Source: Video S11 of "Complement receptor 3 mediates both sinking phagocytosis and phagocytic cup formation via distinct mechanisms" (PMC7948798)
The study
The authors present opsonized human red blood cells to resident peritoneal macrophages from wild-type or knockout mice, kept overnight on fibronectin-coated slides, and film the encounters by time-lapse spinning disk confocal microscopy to test which receptors and signalling proteins are involved.

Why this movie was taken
It belongs to the set (Videos S10–S12) on Fcer1g/Tyrobp double knockout macrophages, which lack the ITAM adaptors FcR γ chain and DAP12. The red cells carry IgM, which Fcγ receptors do not recognize, and complement C3b/iC3b, deposited using C5-deficient mouse serum. Green: Alexa Fluor 488 anti-F4/80 antibody, a macrophage marker and membrane label. Red: pHrodo Red in the red cell cytosol; it brightens as pH falls and is lost on lysis. Single two-colour view; the available caption is cut off, so whether it is one optical section or a projection is unsure. Z-stacks were typically taken every 15 s at 37 °C; imaging in this set lasted 30 min, but the exact length of this clip is unsure. No clock or scale bar is visible in the frames supplied.

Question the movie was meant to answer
How do macrophages without these two adaptors respond to complement-opsonized red cells, and what do the cell surface and the red cells do over time?

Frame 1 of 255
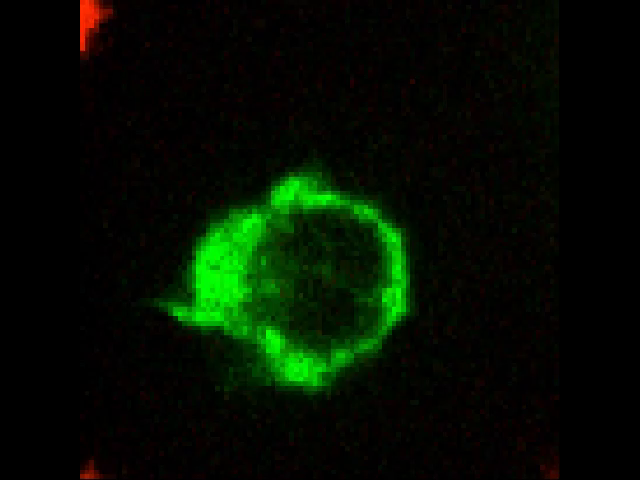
A resident peritoneal macrophage is resting on fibronectin and has not yet touched a target. F4/80 antibody outlines its plasma membrane, and the dim interior fits a surface label that has barely been internalized. The label is thickest in a broad patch on one flank, with smaller thickenings elsewhere and a thin, pointed process. These are probably folded or ruffled membrane and a fine protrusion, which would give the cell spare surface and a way to probe its surroundings, though one frame cannot show whether they are moving.

The targets are red cells carrying IgM and C3b/iC3b. In macrophages generally, the integrin CR3 (αMβ2) binds iC3b, and signalling to actin lets the membrane take in the particle. FcR γ chain and DAP12 carry ITAMs that recruit the kinase Syk, and integrins can borrow such adaptors in some leukocytes. This cell lacks both, so the experiment asks whether complement receptors can still drive capture and engulfment without them.

Red cells appear only at the margins of the field, retaining pHrodo and therefore not fully lysed. No distinct pHrodo-filled body lies inside the macrophage, so any later uptake in this view can be followed from the start.

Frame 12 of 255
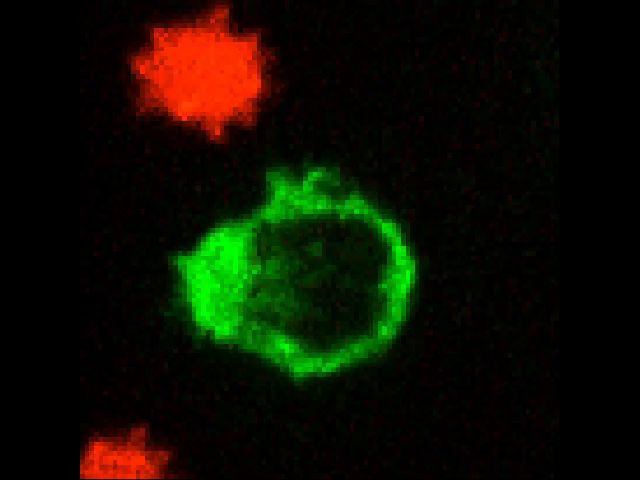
The macrophage is actively remodelling its surface before any contact, so ruffling continues without FcR γ chain and DAP12. The pointed process retracts early, another appears briefly on the opposite side from the approaching red cell, and later a spike rises and gives way to a short, curved ruffle on the side facing it. This turnover probably reflects repeated actin assembly and collapse beneath the F4/80-labelled membrane. Because protrusions also form away from the target, they look like general probing rather than a directed reach. The broad F4/80-rich patch changes outline but persists, as a reserve of folded membrane might.

One red cell has drifted fully into view and another has moved in partway. With no visible tether, they are probably carried by fluid. The nearer cell is spiky, an echinocyte shape that can arise from handling, labelling or nearby glass. It retains pHrodo, so it has not lysed, and a clear gap still separates it from the macrophage: capture has not begun in this view.

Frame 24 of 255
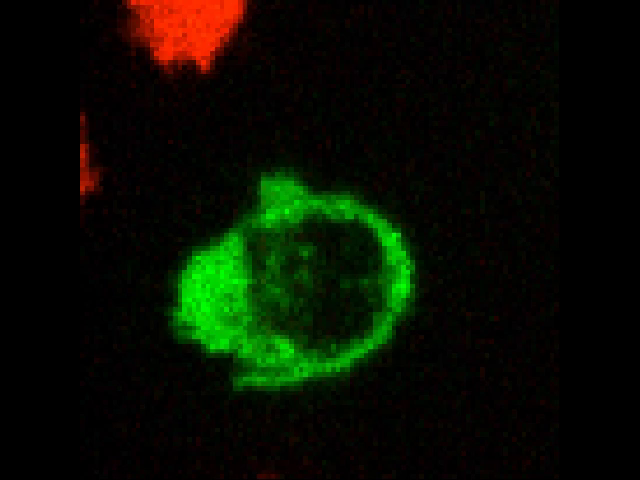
The macrophage keeps ruffling without capturing anything. The ruffle facing the nearest red cell gathers its separate peaks into one taller, leaning fold, sinks and fades, then rebuilds as a short, blunt lobe at nearly the same site, so this stretch of cortex probably remains a preferred place for actin assembly. On the opposite flank a new protrusion appears late: a faint wisp becomes a thin flap with a free edge lying alongside the F4/80-rich patch. No red cell touches either site, so contact is not needed to trigger these protrusions.

The nearest red cell turns and moves off without touching the macrophage, the second one almost leaves the field, and a third edges in beside the F4/80-rich flank. Their movements fit loose cells carried by fluid. The departure is a missed encounter rather than a failure of complement receptors to bind. Faint F4/80 spots inside the cell could be early endocytic vesicles or membrane folds above or below.

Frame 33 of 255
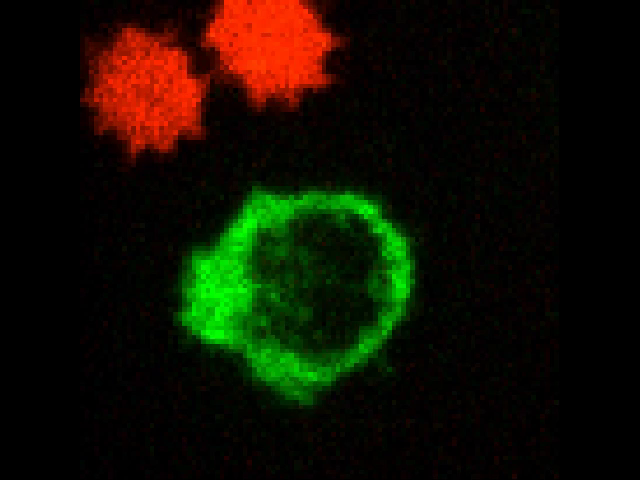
The macrophage keeps probing, but its protrusions are short-lived and none has captured a target. The lobe facing the red cells narrows to a thin point and then sinks into an angular shoulder, while the cortex between it and the F4/80-rich patch thickens. Meanwhile the flap on the opposite flank loses its free edge and is replaced by a blunt lobe pointing away from the targets. A fine spike rises briefly from the patch and is gone by the end. This is probably actin growing and collapsing locally, with membrane folding back into the cortex; the cell body stays put, as an adherent cell would.

Two red cells drift further in and come close together, still separated from the macrophage by a clear gap. Both are crenated and retain pHrodo. One is slightly dimmer, which could reflect dye loading or focal position and does not show a pH difference. Complement-receptor binding therefore remains untested here. The faint internal F4/80 signal shifts without building up, so sustained uptake of label is not evident.

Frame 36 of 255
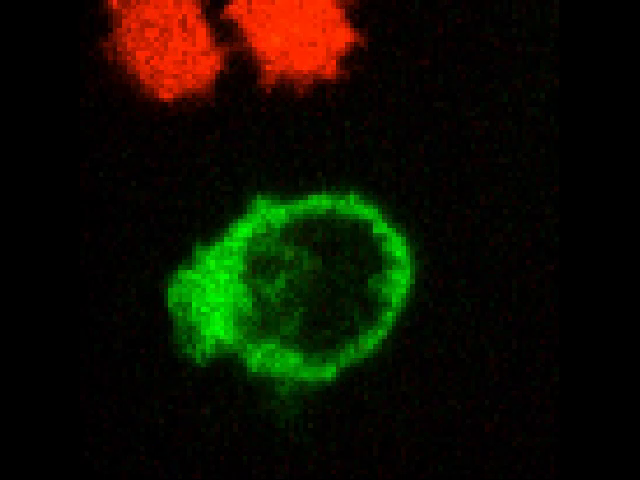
The macrophage shifts its ruffling to the F4/80-rich flank, again without a target in contact. The patch spreads outward into a broader, lobed fold with a fainter outer skirt, probably a thin sheet pushed out by new actin assembly or stored folds opening out. The blunt lobe on the side away from the red cells flattens into the cortex, and only a faint wisp projects nearby, while the shoulder facing the red cells stays small. The largest extension therefore does not point straight at the targets, which again favours undirected probing.

Both red cells move away, widening the gap, so complement-receptor capture still has not been tested. The dimmer cell now appears elongated, probably because it has turned. Its pHrodo signal rises slightly but remains about 10% below its neighbour's, which is partly saturated. A difference that persists as the cells move fits unequal dye loading, though focal height could contribute, and gives no sign of acidification in a cell still outside the macrophage.

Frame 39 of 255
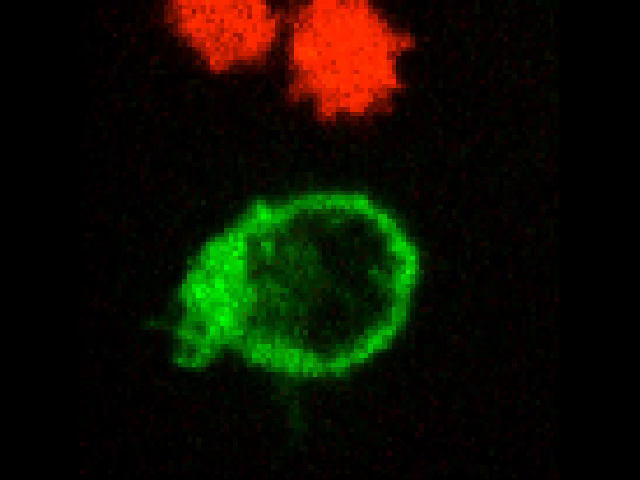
The macrophage partly gathers in its broad flank ruffle and reshapes the remainder into finer structures. The outer edge of the F4/80-rich patch draws back, and its fainter skirt becomes a small lobe with a labelled rim around a dimmer centre. This is probably a membrane sheet curling on itself. Such a loop could precede fluid uptake by macropinocytosis, but it is still open to other readings, including a simple fold seen edge-on, and no closed vesicle has moved inward.

A fine spike now projects from the same flank, and the wisp on the side away from the red cells lengthens into a thin strand. These could be filopodia supported by actin bundles, or retraction fibres left attached to the fibronectin. Neither points at a target.

Both red cells shift sideways together, one swinging closer to the macrophage while the other recedes. A clear gap remains and both keep pHrodo, so complement-receptor capture has still not begun.

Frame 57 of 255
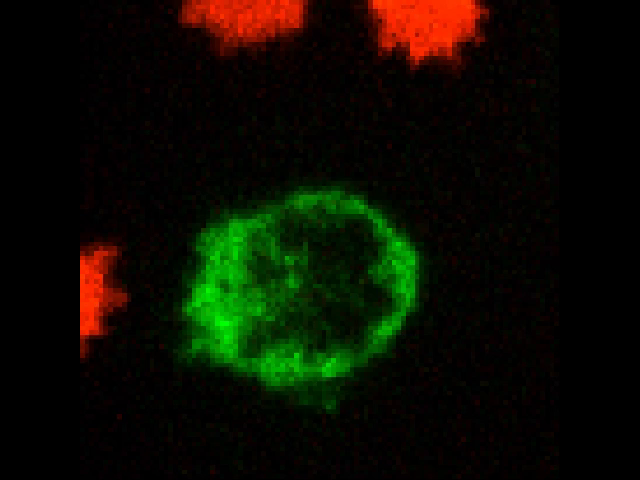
The macrophage keeps recycling its ruffles, again without touching a target. The rimmed lobe on its F4/80-rich flank sinks back, pushes out again, then merges into the patch, and a thin upright flap rises from the patch's other corner and quickly folds down. The patch ends less compact and more textured, while the cortex on the side away from the first red cells thickens into lobes with a faint new skirt. Actin assembly has probably shifted between sites, redistributing folded membrane. The earlier spike and strand vanish promptly, which favours short-lived filopodia, although retraction fibres can also detach.

Just inside the patch, a small dim space with an F4/80-labelled rim appears as the flap folds, then becomes less distinct. It may be a macropinosome or simply a gap between folds; closure and inward movement are not resolved.

The first two red cells recede, and another crenated, pHrodo-retaining cell enters beside the ruffling flank. A gap remains, so complement-receptor capture is still untested.

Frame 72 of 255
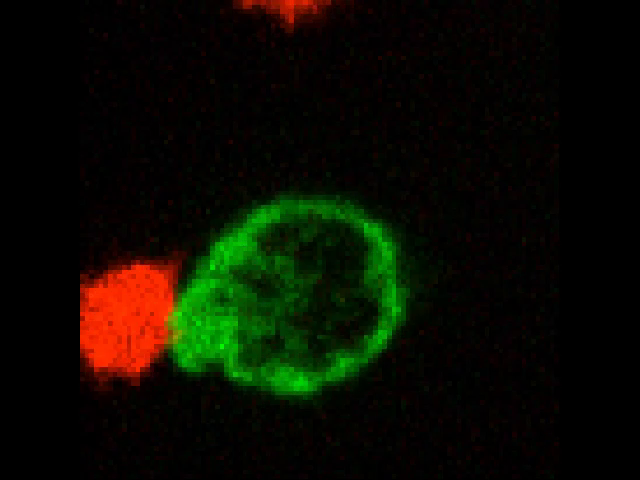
The macrophage now makes its first apparent contact with an opsonized red cell, at the tip of a ruffle already extended before the target arrived. A faint wisp is followed by a broad lobe pushing out from the F4/80-rich flank, which sharpens into a wedge; only then does the red cell close most of the gap and press against it. The lobe was therefore probably another bout of probing that happened to intercept a drifting target. Elsewhere the skirt retracts and the cortex smooths, so membrane and actin activity are concentrating on this flank, a shift that began before contact.

By the end the lobe is blunter and F4/80 and pHrodo signals meet at a small patch, although blur could create that overlap. CR3 could now be engaging iC3b, but firm capture requires the red cell to stay put. No cup arms flank it, and it keeps pHrodo without obvious brightening, so engulfment has not begun. Its contacting edge looks smoother, perhaps from local flattening or turning.

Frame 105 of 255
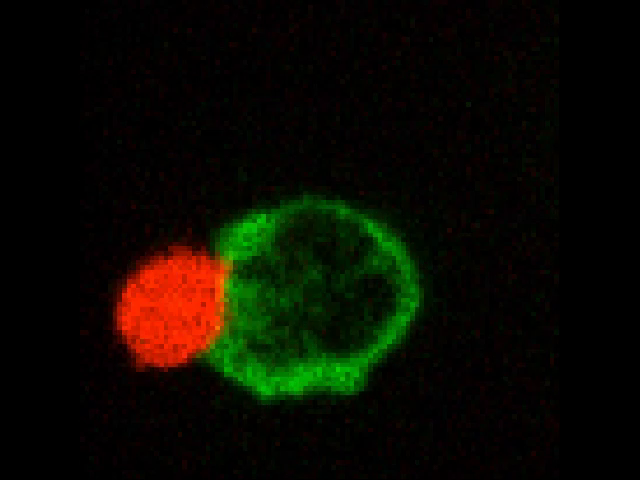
The macrophage has captured the red cell and is drawing it in. The target stays attached as the supporting lobe shortens, travelling with it farther than the cell body shifts, so the earlier touch has become a load-bearing bond. Complement receptors, probably CR3 on iC3b, can therefore hold a target without FcR γ chain and DAP12. Actomyosin contraction or collapse of the ruffle's actin could supply the pull.

The contact spreads early from a small patch to a broad, flattened interface, then becomes slightly concave. F4/80-rich membrane thins behind it and a thickened shoulder forms at one edge, with a smaller lip at the other. Folded membrane has probably opened to let more receptors bind, starting a shallow cup, but most of the red cell remains outside.

Late on, the red cell loses most of its spikes and rounds up, perhaps through tension, swelling or turning. It keeps pHrodo, so it has not lysed; near-saturated signal could hide modest brightening.

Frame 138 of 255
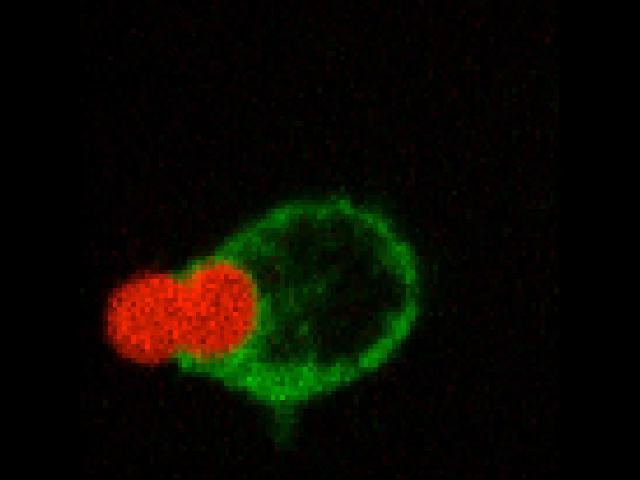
The macrophage has progressed from a shallow cup to partial engulfment and is squeezing the red cell as it takes it in. Early on, an F4/80-labelled flap rises from the contact edge over one side of the nearly round target, then lies down along it as a thin sheet. A notch forms beneath it on that side, so this brief protrusion probably became one lip of the mouth. The red cell then elongates and a waist forms on both sides. The gradual change favours one deformed red cell over the arrival of a second.

No tall collar surrounds the target in this view: its inner half sits within the macrophage's own outline, which fits sinking through a narrow mouth, helped by a small lip. Complement-coated red cells are known to be squeezed into hourglasses in this way by macrophages lacking Syk [PMC8191298]. Rim tension, perhaps from actomyosin, and CR3–iC3b bonds around the inner half could hold the waist; neither is labelled.

The shoulder beside the flap thins as that flank stretches into a taper, while F4/80-rich membrane on the other flank stays thick and sends out a spike. Both halves keep similar pHrodo signal, slightly dimmer than before, as is F4/80, perhaps from bleaching; neither lysis nor acidification is evident.

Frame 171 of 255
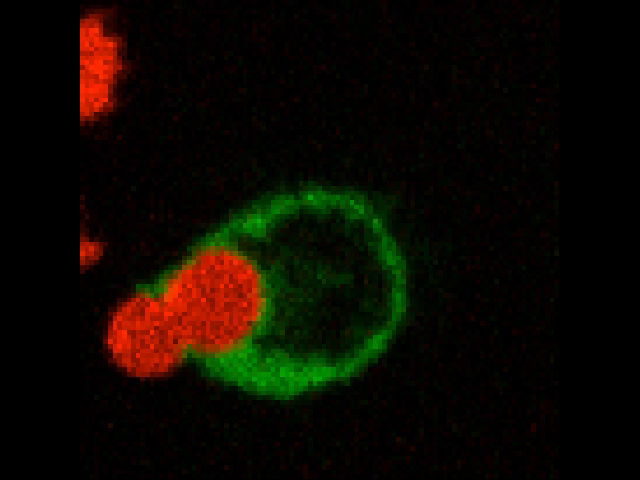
The macrophage is pulling the red cell inward through a narrow mouth, so engulfment keeps advancing without FcR γ chain and DAP12. The waist narrows by about a quarter while the two halves stay fairly similar in size, then holds nearly constant. Over the interval the inner part gains roughly a quarter in sectional area as the outer part loses about 15%, which suggests that red cell contents are passing through the constriction, although one view cannot measure volume. The mouth advances unevenly: the F4/80-labelled lip on one side creeps outward late, carrying its notch toward the outer bulb, while the lip beside the thick F4/80-rich flank barely moves. Local actin assembly and fresh CR3–iC3b bonds may drive that small lip. Most of the progress is inward movement, as in sinking, with a tight or contractile rim as a possible cause of the neck.

The earlier spike collapses into a blunt lobe and merges with the thick flank. A strand then rises from the opposite flank, broadens into a faint sheet and largely withdraws, so probing continues during engulfment.

The outer bulb is still exposed, so the mouth has not closed. Both parts retain similar pHrodo signal, showing neither lysis nor clear acidification. Other pHrodo-retaining red cells enter nearby without touching.

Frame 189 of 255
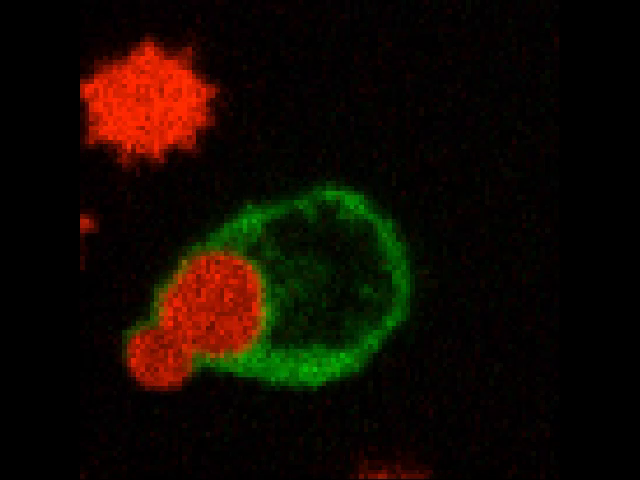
The macrophage is closing in on the exposed end of the red cell by moving its rim mostly along one side. After a brief lag the outer bulb shrinks steadily, losing over a third of its sectional area, while the inner part becomes larger and rounder, so red cell contents are probably still passing through the neck. A thin F4/80-labelled lip now extends along the edge of the outer bulb, while the lip by the thick shoulder stays near the neck. The bulb tilts toward that slower side, as lopsided rim advance could cause. The likely drivers remain actin growth with new CR3–iC3b bonds at the leading lip and contraction at the neck; none is labelled here.

A crenated, brighter red cell drifting nearby offers a useful comparison. Its spikes suggest that smoothing of the captured cell comes from engulfment rather than the medium. Its brightness is a weaker guide, because it has only just entered this view and may be less bleached. Both captured parts grow dimmer, so no acidification is evident, but bleaching, swelling or slight dye leakage could hide a modest rise. The outer tip still lacks a visible F4/80 cover, so closure is incomplete.

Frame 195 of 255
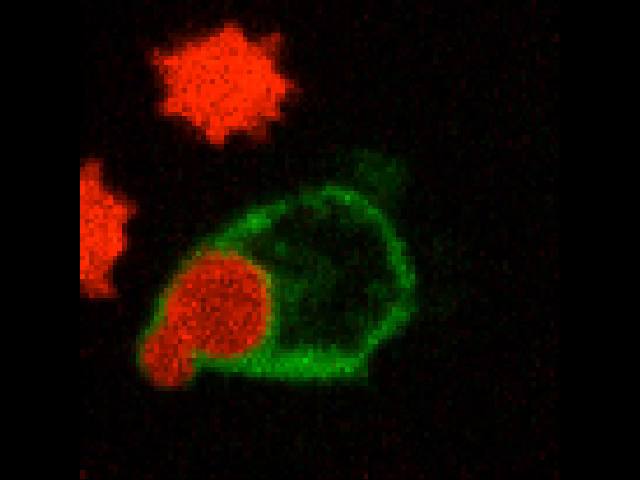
The macrophage keeps drawing the red cell through the cup mouth, and the exposed remnant is now clearly smaller. The outer bulb shrinks and moves toward the cell body as the inner part becomes slightly fuller, which supports continued transfer of contents through the neck. On the leading side the notch has softened, and the F4/80-labelled lip runs almost smoothly from flank to bulb. The opposite lip remains at the neck and the tip is still uncovered, so the cup has not closed.

The thick shoulder flattens into a straight band ending in a sharp corner, with the adjoining cortex pulled straight. Folded membrane is probably being stretched or spent under tension. Late on, a faint F4/80-labelled veil appears beyond the cortex on the side away from the target, probably a thin ruffle; engulfment has not monopolized protrusion.

Loose red cells drift by untouched. They stay spiky and brighter than the captured one, which still shows no acidification.

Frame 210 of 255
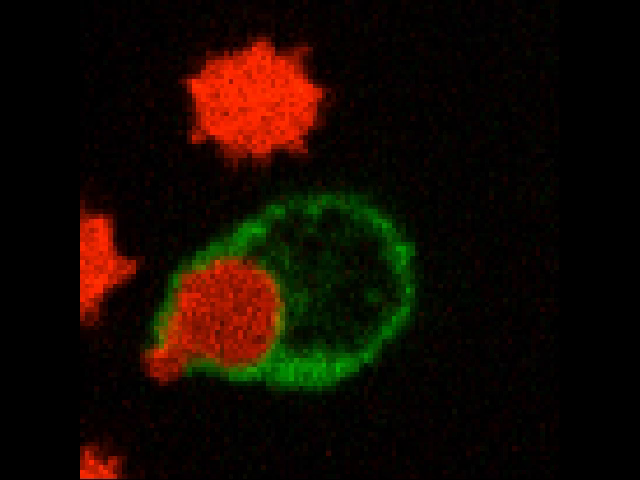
The macrophage has nearly finished engulfing the red cell, leaving only a small nub exposed. The outer bulb shrinks steadily while the inner part fills out toward the leading side, so the two now form one body tapering to the nub. The cup mouth has therefore probably slid outward as contents moved in. F4/80-labelled membrane on the leading side thickens and reaches the base of the nub, as a lip still fed by actin growth and CR3–iC3b bonds might. The nub remains connected and its tip uncovered, so neither closure nor pinching off of a fragment is shown, and part of it could lie out of focus.

The straight band beside the target loses its sharp corner early and rounds into a thicker crescent, which weakens my earlier suggestion that its folded membrane was being spent; tension there has probably eased. The veil on the far side fades, a faint wisp comes and goes nearby, and the cortex becomes rounder.

The captured red cell keeps its pHrodo but stays dimmer than loose cells, showing neither lysis nor acidification.

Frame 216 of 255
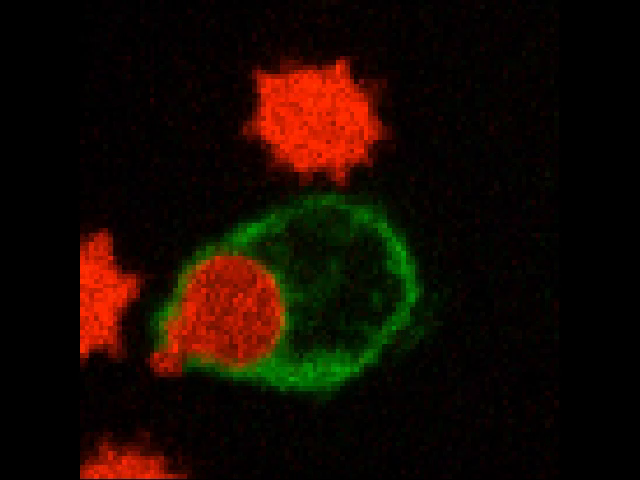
The macrophage keeps closing over the red cell, taking up a little more of the exposed nub. The nub changes little at first, then shrinks and shifts toward the cell body, while the engulfed part becomes rounder and joins it through a narrower taper. Rim contraction probably continues to push the remaining contents inward. On the leading side, F4/80-labelled membrane bulges beside the taper as a thicker lip, perhaps a new bout of actin-driven advance, but the nub's tip is still uncovered, so the cup has not sealed.

The crescent beside the target regains an angular outer corner, and a faint veil reappears on the far flank, so ruffling continues elsewhere during late engulfment.

A second, spiky red cell drifts close to the upper cortex. The macrophage raises no protrusion toward it and a thin gap remains, so a second capture has not begun. The partly engulfed cell stays dimmer than this neighbour, still without sign of acidification or lysis.

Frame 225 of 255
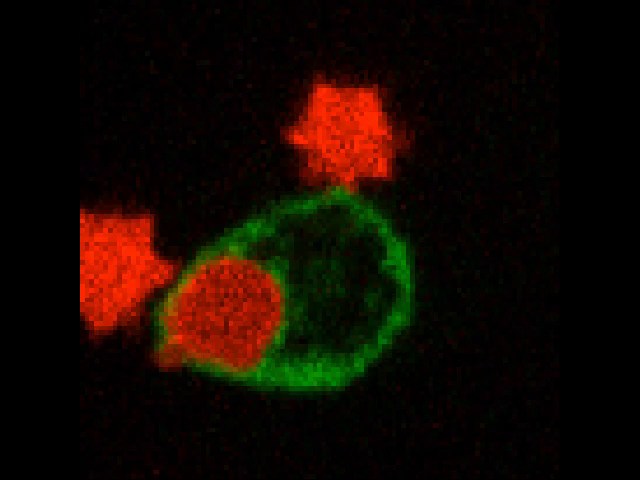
The macrophage has almost drawn in the first red cell while apparently making contact with a second. The exposed nub shrinks and dims as the engulfed part broadens toward the leading side, where the taper largely disappears and the thick F4/80 lip thins to a narrow rim. The last contents are probably passing through the neck and spreading the cup membrane over a fuller red cell. A faint nub remains, and it may be thinner or partly out of focus, so sealing is not established.

On the upper cortex, the second red cell turns and edges closer until one spike meets the F4/80-labelled membrane. The rounded cortex becomes slightly peaked there only at the end, perhaps because CR3–iC3b bonds are pulling on it or because a small actin protrusion is forming. No cup is present, and firm capture still needs sustained attachment. A third red cell's spike comes very near the leading side. Both newcomers stay crenated and brighter than the engulfed cell, which shows neither clear acidification nor lysis.

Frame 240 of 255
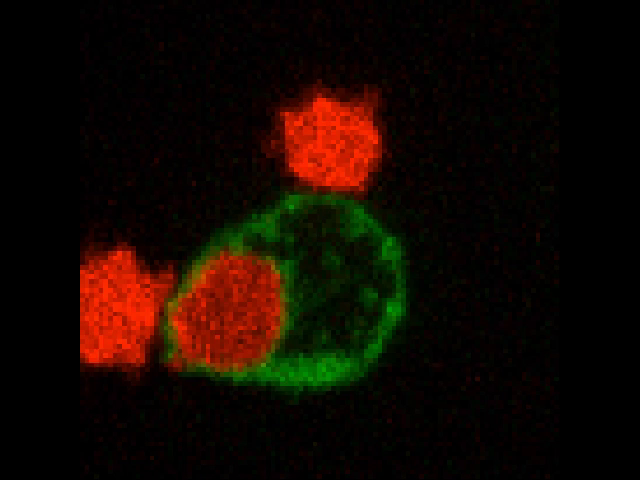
The macrophage has drawn almost the whole first red cell inside. The exposed nub shrinks early to a small pHrodo-filled corner, which then recedes slowly into the rounded body. F4/80-labelled membrane now outlines most of the target, but the rim is thin and indistinct at that corner, so the cup looks nearly closed without proof of sealing. Final closure probably needs the rim membranes to meet and fuse, which this view may not resolve.

The second red cell stays at the upper cortex. It first touches by its spikes, then turns a broader, smoother face toward the membrane, and the cortex's peak flattens into a shallow plateau. Persistent apposition favours CR3–iC3b attachment over a chance brush, but no cup arms rise. The third cell slides along the leading side without clear capture.

Small F4/80 spots become more distinct inside the macrophage, possibly endocytic vesicles or folds. The engulfed cell remains dimmer than its neighbours, showing neither acidification nor lysis.

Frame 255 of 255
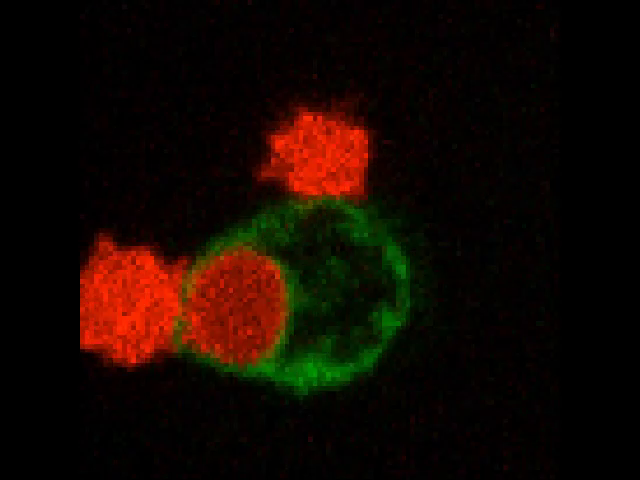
The macrophage has now taken the first red cell essentially whole, so complement-driven engulfment runs to apparent completion here without FcR γ chain and DAP12. The last pHrodo-filled corner recedes into a smooth, nearly round profile, and a thin F4/80-labelled rim can be followed around most of its outer face. Rounding fits release from the tight mouth, probably as the rim membranes meet. Fusion itself is unresolved, and a small opening above or below this view remains possible.

The second red cell settles toward the upper cortex, which itself lowers little, and keeps a flat contact; this strengthens the case for attachment. The third closes its gap and presses against the membrane covering the engulfed cell. Neither gains a cup; membrane or actin may be limiting, or contact may be too recent. A faint veil reappears on the far flank, so ruffling persists.

The engulfed cell keeps pHrodo but stays dimmer than both neighbours, a gap that earlier bleaching could explain because it has been in view far longer. Uptake is shown without lysis or detectable acidification by the clip's end. Comparing its efficiency with wild type would require other cells.

